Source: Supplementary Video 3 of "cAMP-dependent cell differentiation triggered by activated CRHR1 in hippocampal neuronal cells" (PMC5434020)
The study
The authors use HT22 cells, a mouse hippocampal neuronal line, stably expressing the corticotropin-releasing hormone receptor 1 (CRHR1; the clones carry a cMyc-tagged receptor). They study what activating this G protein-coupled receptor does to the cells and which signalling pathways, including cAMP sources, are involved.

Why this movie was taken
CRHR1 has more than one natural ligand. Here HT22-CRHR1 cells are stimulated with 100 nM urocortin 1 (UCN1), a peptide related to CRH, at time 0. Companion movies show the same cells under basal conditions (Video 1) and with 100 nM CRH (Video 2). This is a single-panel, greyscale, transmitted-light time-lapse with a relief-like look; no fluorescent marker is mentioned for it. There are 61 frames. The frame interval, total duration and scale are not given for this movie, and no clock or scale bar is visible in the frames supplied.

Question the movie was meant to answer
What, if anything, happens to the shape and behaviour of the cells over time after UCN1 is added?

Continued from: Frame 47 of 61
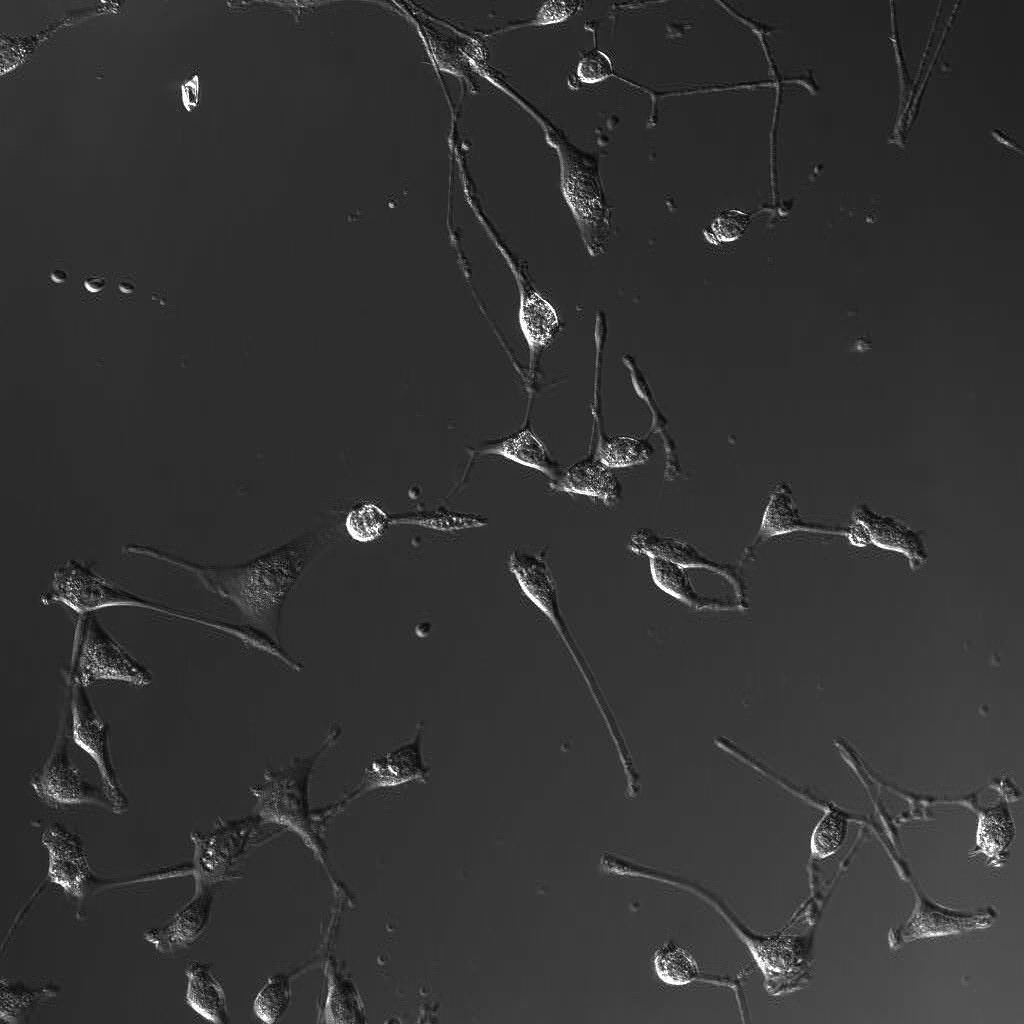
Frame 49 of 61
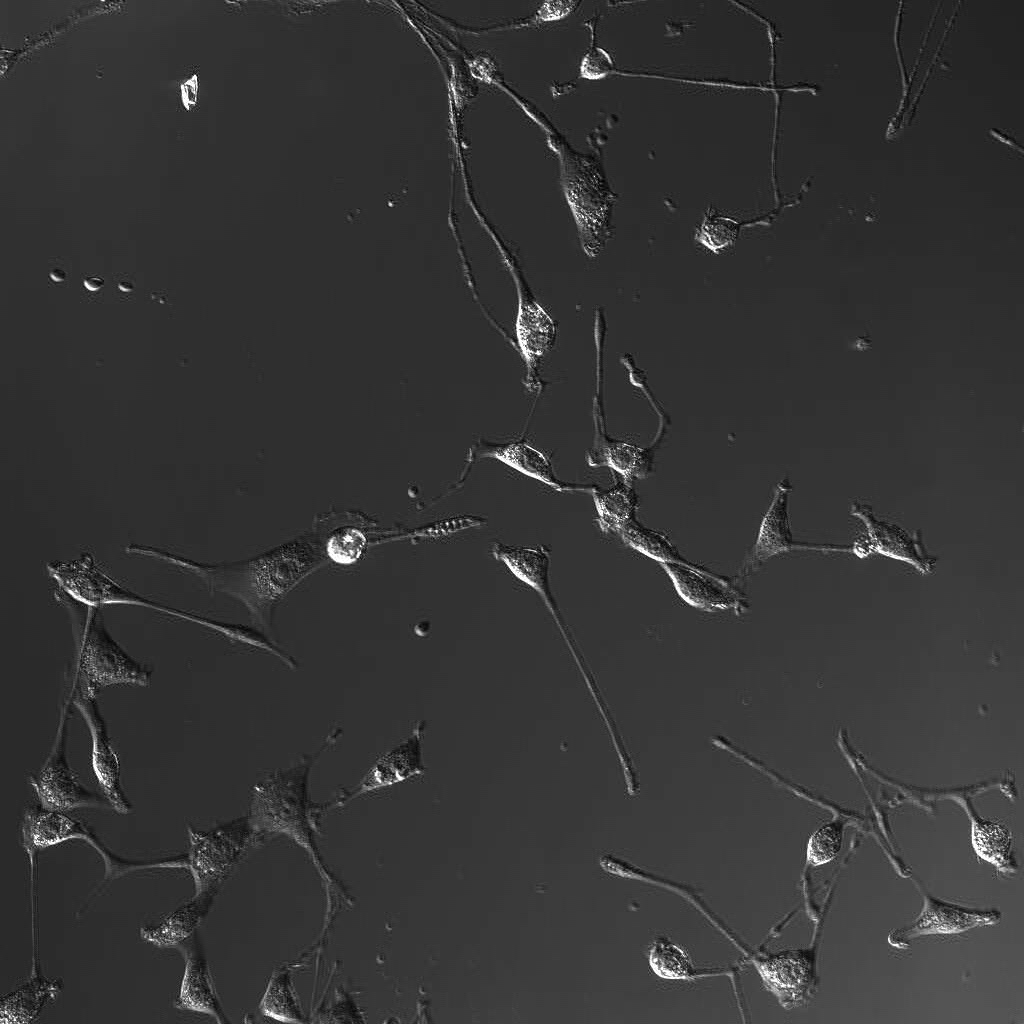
The cells are re-forming contacts as quickly as they lose them. Beside the upper-middle chain, the middle cell of the compact trio rounds for one frame, then spreads again without cleaving and meets the right-hand group. There, the ring closes as its two bodies slide into a line and the upper one shifts toward the trio. The group's lost link is thus replaced through a new contact.

Tension is clearest in the upper top daughter. Its long process is bent where a side branch anchors it, kinks further, then straightens once the branch is gone, as a stretched cable would when a side tether releases. The thread down to the chain's lowest cell also thins.

The smooth ball stays round and drifts toward the triangular cell, still uncleaved, so mitosis remains likely but unproven. The lower-right round cell instead becomes oval and granular without dividing, weakening my earlier mitotic suggestion. Branched and elongated shapes persist under UCN1, but remain dynamic, and any cAMP contribution is untested.

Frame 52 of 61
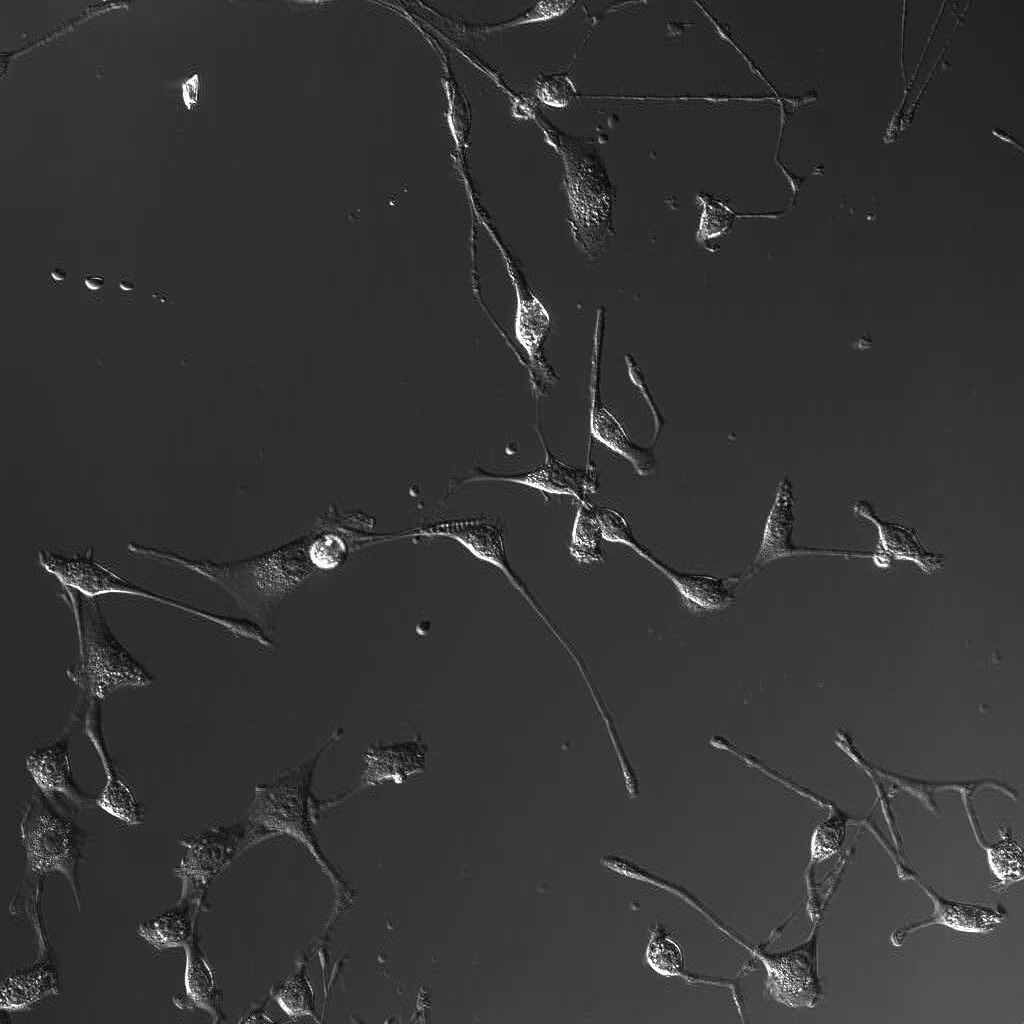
The cells keep exchanging contacts, and the long-persistent monopolar cell finally joins a neighbour. Its body advances while its tail tip stays fixed, so the tail lengthens and bows. By the last frame its front meets the triangular cell's beaded arm, making a continuous bridge; mutual adhesion probably steadies the contact, though a functional junction cannot be inferred.

In the compact trio, the upper body slides up its own process, stretching a broad contact into a thread. One right-hand-group cell moves the opposite way, into the trio, towing a process from its former partner. In the left cluster, a link to the lower clump disappears within one frame and its owner becomes broad and flat with fine edge fibres, so lost tension may allow spreading.

The smooth ball is still uncleaved after several frames, longer than most earlier mitoses. Mitotic delay, or detachment with early death, is now as plausible as normal division. Elongated and flat cells still coexist, so no uniform UCN1 response is evident.

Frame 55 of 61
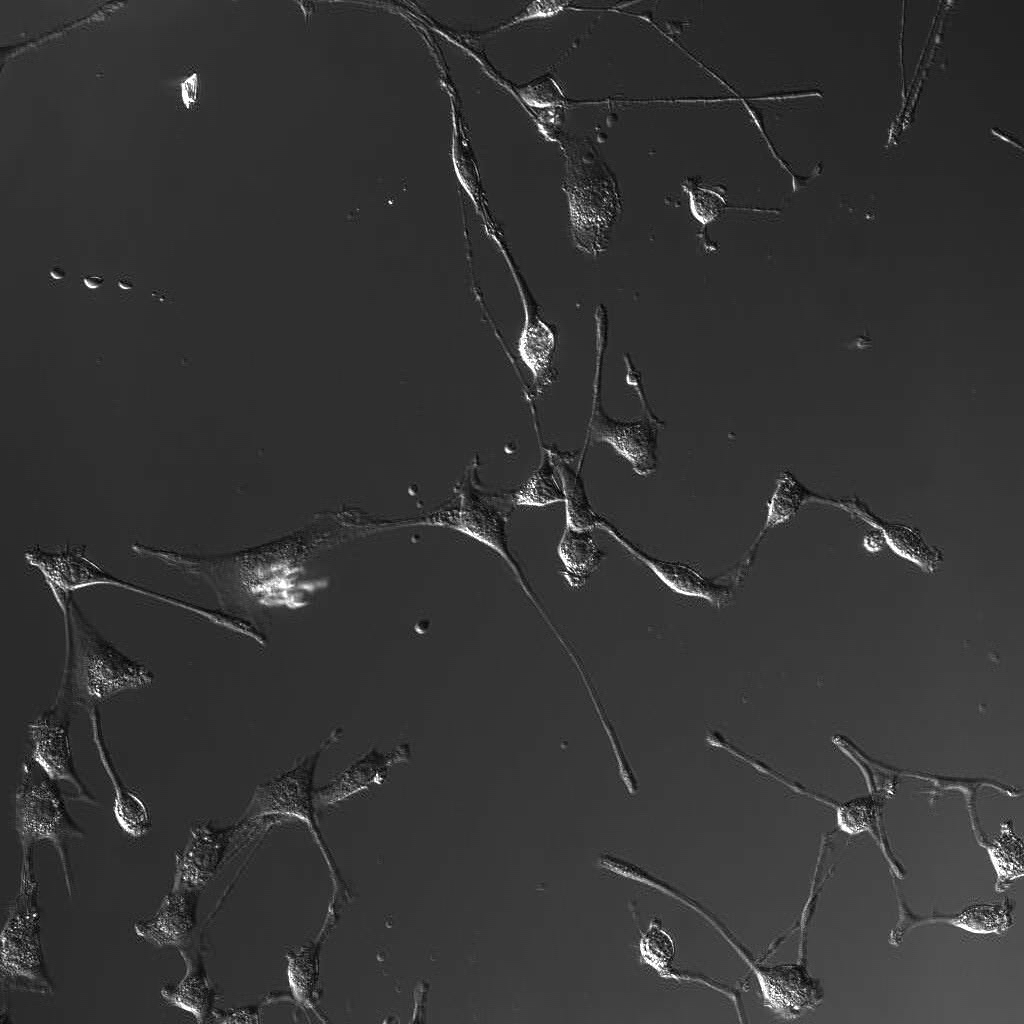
One cell now appears to die while its neighbours stay attached. The smooth ball beside the triangular cell remains intact for one more frame, then abruptly becomes a cluster of bright lobes, and then a ragged, blurred mass. No viable daughters appear, so my earlier view that it was probably entering normal mitosis now looks wrong. Apoptotic blebbing, perhaps after mitotic arrest, is most likely, though the cause is unknown. One death does not make UCN1 toxic.

The formerly isolated monopolar cell keeps its tail tip fixed and its bridge to the triangular cell. The trio's uppermost cell meanwhile shortens its side process, and by the last frame the two are joined by a short, broad contact, linking both networks. The lower top daughter rounds, then re-spreads with only a short stub. Its link has failed, and the process beyond straightens, as tension release predicts. Long processes persist around these losses, but a UCN1 or cAMP contribution remains unproven.

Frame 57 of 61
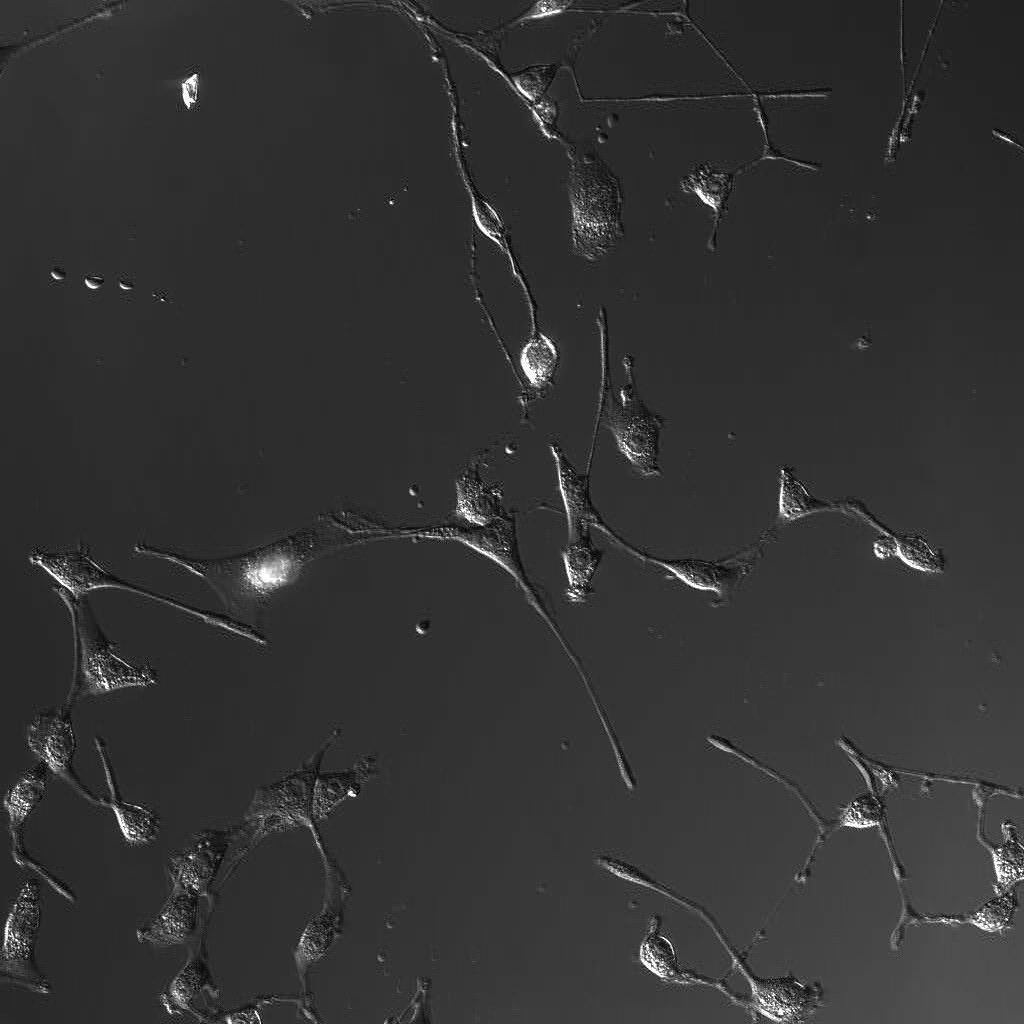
The cells are trading one contact for another, and a whole body can cross a bridge within one frame. The trio's uppermost cell slides onto the formerly isolated monopolar cell, where it ruffles and spreads. Its former contact with the trio becomes a thin strand that then slackens, so the linked networks are separating again. The process coming down from the chain above breaks in the same frame, leaving beaded fragments; traction from the moving body probably broke it.

Near the top, the lower daughter's broken link re-forms: the process it lost is pulled into a kink, its short arm reaches back, and the two meet in a three-way junction. At lower right, parallel threads between two cells become one, which by the last frame has thinned to a faint trace as the upper cell's arm retracts.

The dying cell's ragged mass compacts without re-spreading, supporting death. Shapes under UCN1 still turn over rather than stabilise; any cAMP contribution remains unproven.

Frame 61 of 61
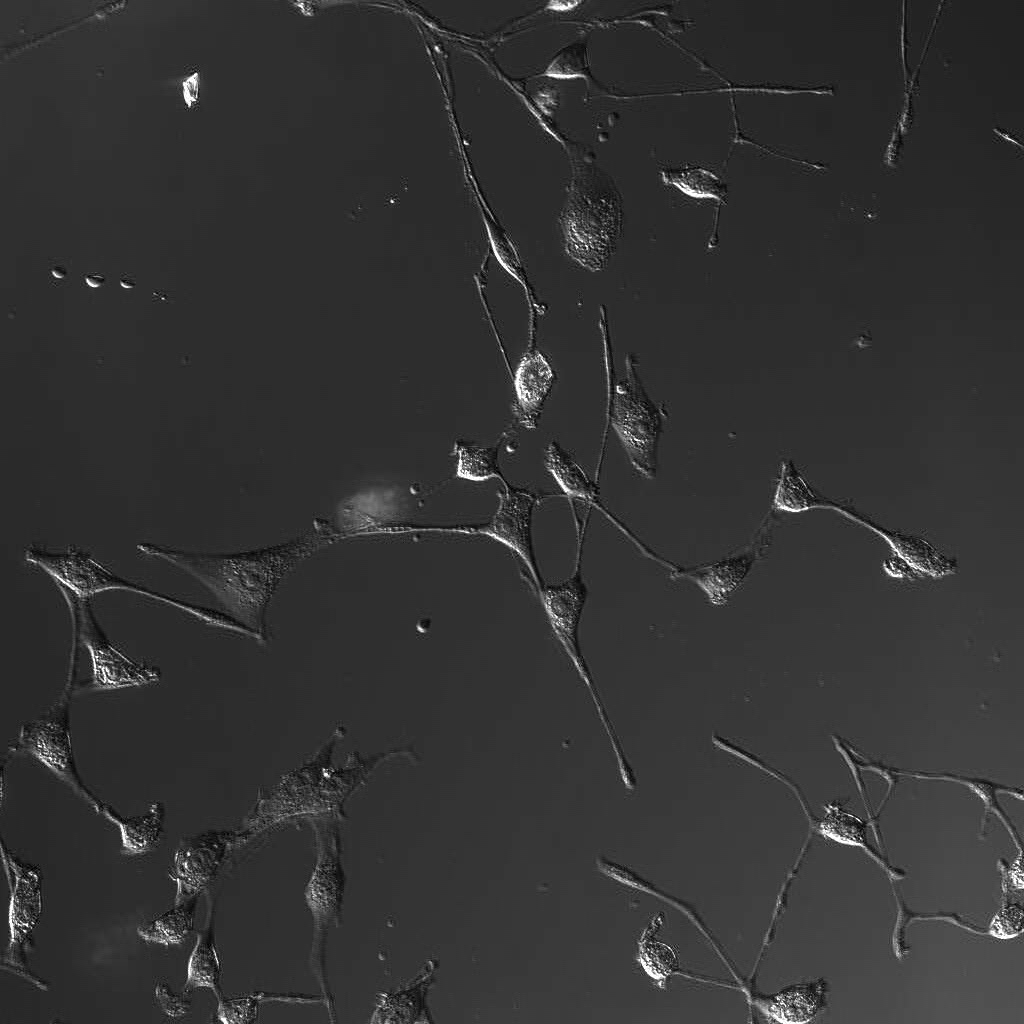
The cells end the movie still rebuilding their network. The trio's lowest body slides down onto the formerly isolated monopolar cell's tail within one frame, towing two processes that close a loop, so the separation in my last note was brief. The trio's former uppermost cell crawls off the monopolar cell again, leaving a thin strand. At lower right, the faint trace between two cells becomes a thick, beaded process; the link had not failed, and the surviving thread probably guided regrowth.

The dead cell's mass drifts and blurs out of focus, consistent with detachment, and exposes a flat triangular cell with an apparently intact nucleus, so its closest neighbour survived.

Across the movie, cells under UCN1 shift from mostly polygonal or short-spindle shapes to long, thin, branched ones, while crawling and, earlier, dividing. Cells without ligand in the companion basal movie also divide, disperse and end with long processes and links. The final network therefore cannot by itself be credited to UCN1 or cAMP; much of it is what these motile cells do anyway.

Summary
HT22 cell shape reflects actin protrusion, actomyosin contraction, adhesion and microtubule-supported processes. CRHR1 is known to raise cAMP through both membrane and soluble adenylyl cyclases, and earlier work attributes the shape change in HT22-CRHR1 cells to the soluble pool (reported in PMC11446442). This label-free movie shows only shape and movement.

No clock is visible, so times are frame numbers. At frame 1 most cells are polygonal or short spindles, though a few already have long processes. One cell rounds and probably divides at frames 2–5; at frames 9–18 many round, several visibly divide, and daughters re-spread; a second, smaller burst follows around frames 24–29, after which no clear division is seen. From frame 18 onward cells disperse, and many long processes form as bodies crawl away from fixed tips. Thin-process length per cell stays low until about frame 26, then roughly doubles by frame 34 and stays high. At frames 37–40 some tips advance on their own. From frame 44 to 61 cells form, slide along, break and rebuild links. One cell is round from frame 46 and apparently dies at frame 54. At frame 61 a branched, still-changing network remains.

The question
The movie answers the question only partly. After UCN1, the cells shift from mostly compact shapes to elongated, branched ones with long, thin processes; comparing frames 1, 34, 47 and 61 shows this clearly. The change is gradual and uneven: flat and compact cells persist at frame 61, and individual processes collapse. The cells keep crawling and at first dividing, so they do not simply stop and differentiate.

The basal movie weakens a simple UCN1 reading. Unstimulated cells also divide, disperse and gain long processes, by a rough measure about twofold per cell over the same number of frames. The increase appears earlier with UCN1 (by frame 34) than in the basal field, but it is later again with CRH, so with one field each, at different densities, this is only a hint. HT22 cells carrying the related receptor CRHR2α extend neurites within an hour of UCN1 (PMC11446442); no such early, uniform change is visible here, though starting shapes are varied and frames are sparse. Tip advance at frames 37–40 fits neurite-like outgrowth best, whereas towing explains much of the rest. Showing that UCN1, CRHR1 or cAMP causes any of it needs many fields, early time points, and receptor or pathway blockade.

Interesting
1. Widespread elongation follows the early divisions (frames 9–29), and basal cells also divide before they elongate. Mitosis might reset adhesions and the cytoskeleton, or both may simply take time. Confidence is high in the order, low in a causal link. Blocking S-phase entry, with and without UCN1 and with a cell-cycle reporter, would test it.

2. Some process tips hold while bodies move. The isolated cell's tail tip stays nearly fixed from frame 30 to 61, suggesting a durable adhesion. Confidence is high in the anchoring, moderate in the mechanism. Paxillin or vinculin imaging, traction-force microscopy and cutting the tail with a laser would test it.

3. Processes zip into Y-junctions (frames 34–37) and straighten when side branches release (frame 49), suggesting that tension and mutual adhesion shape the network. Confidence is moderate; neither force nor adhesion was measured. Laser cutting, myosin II inhibition and blocking candidate cadherins or NCAM would test it.

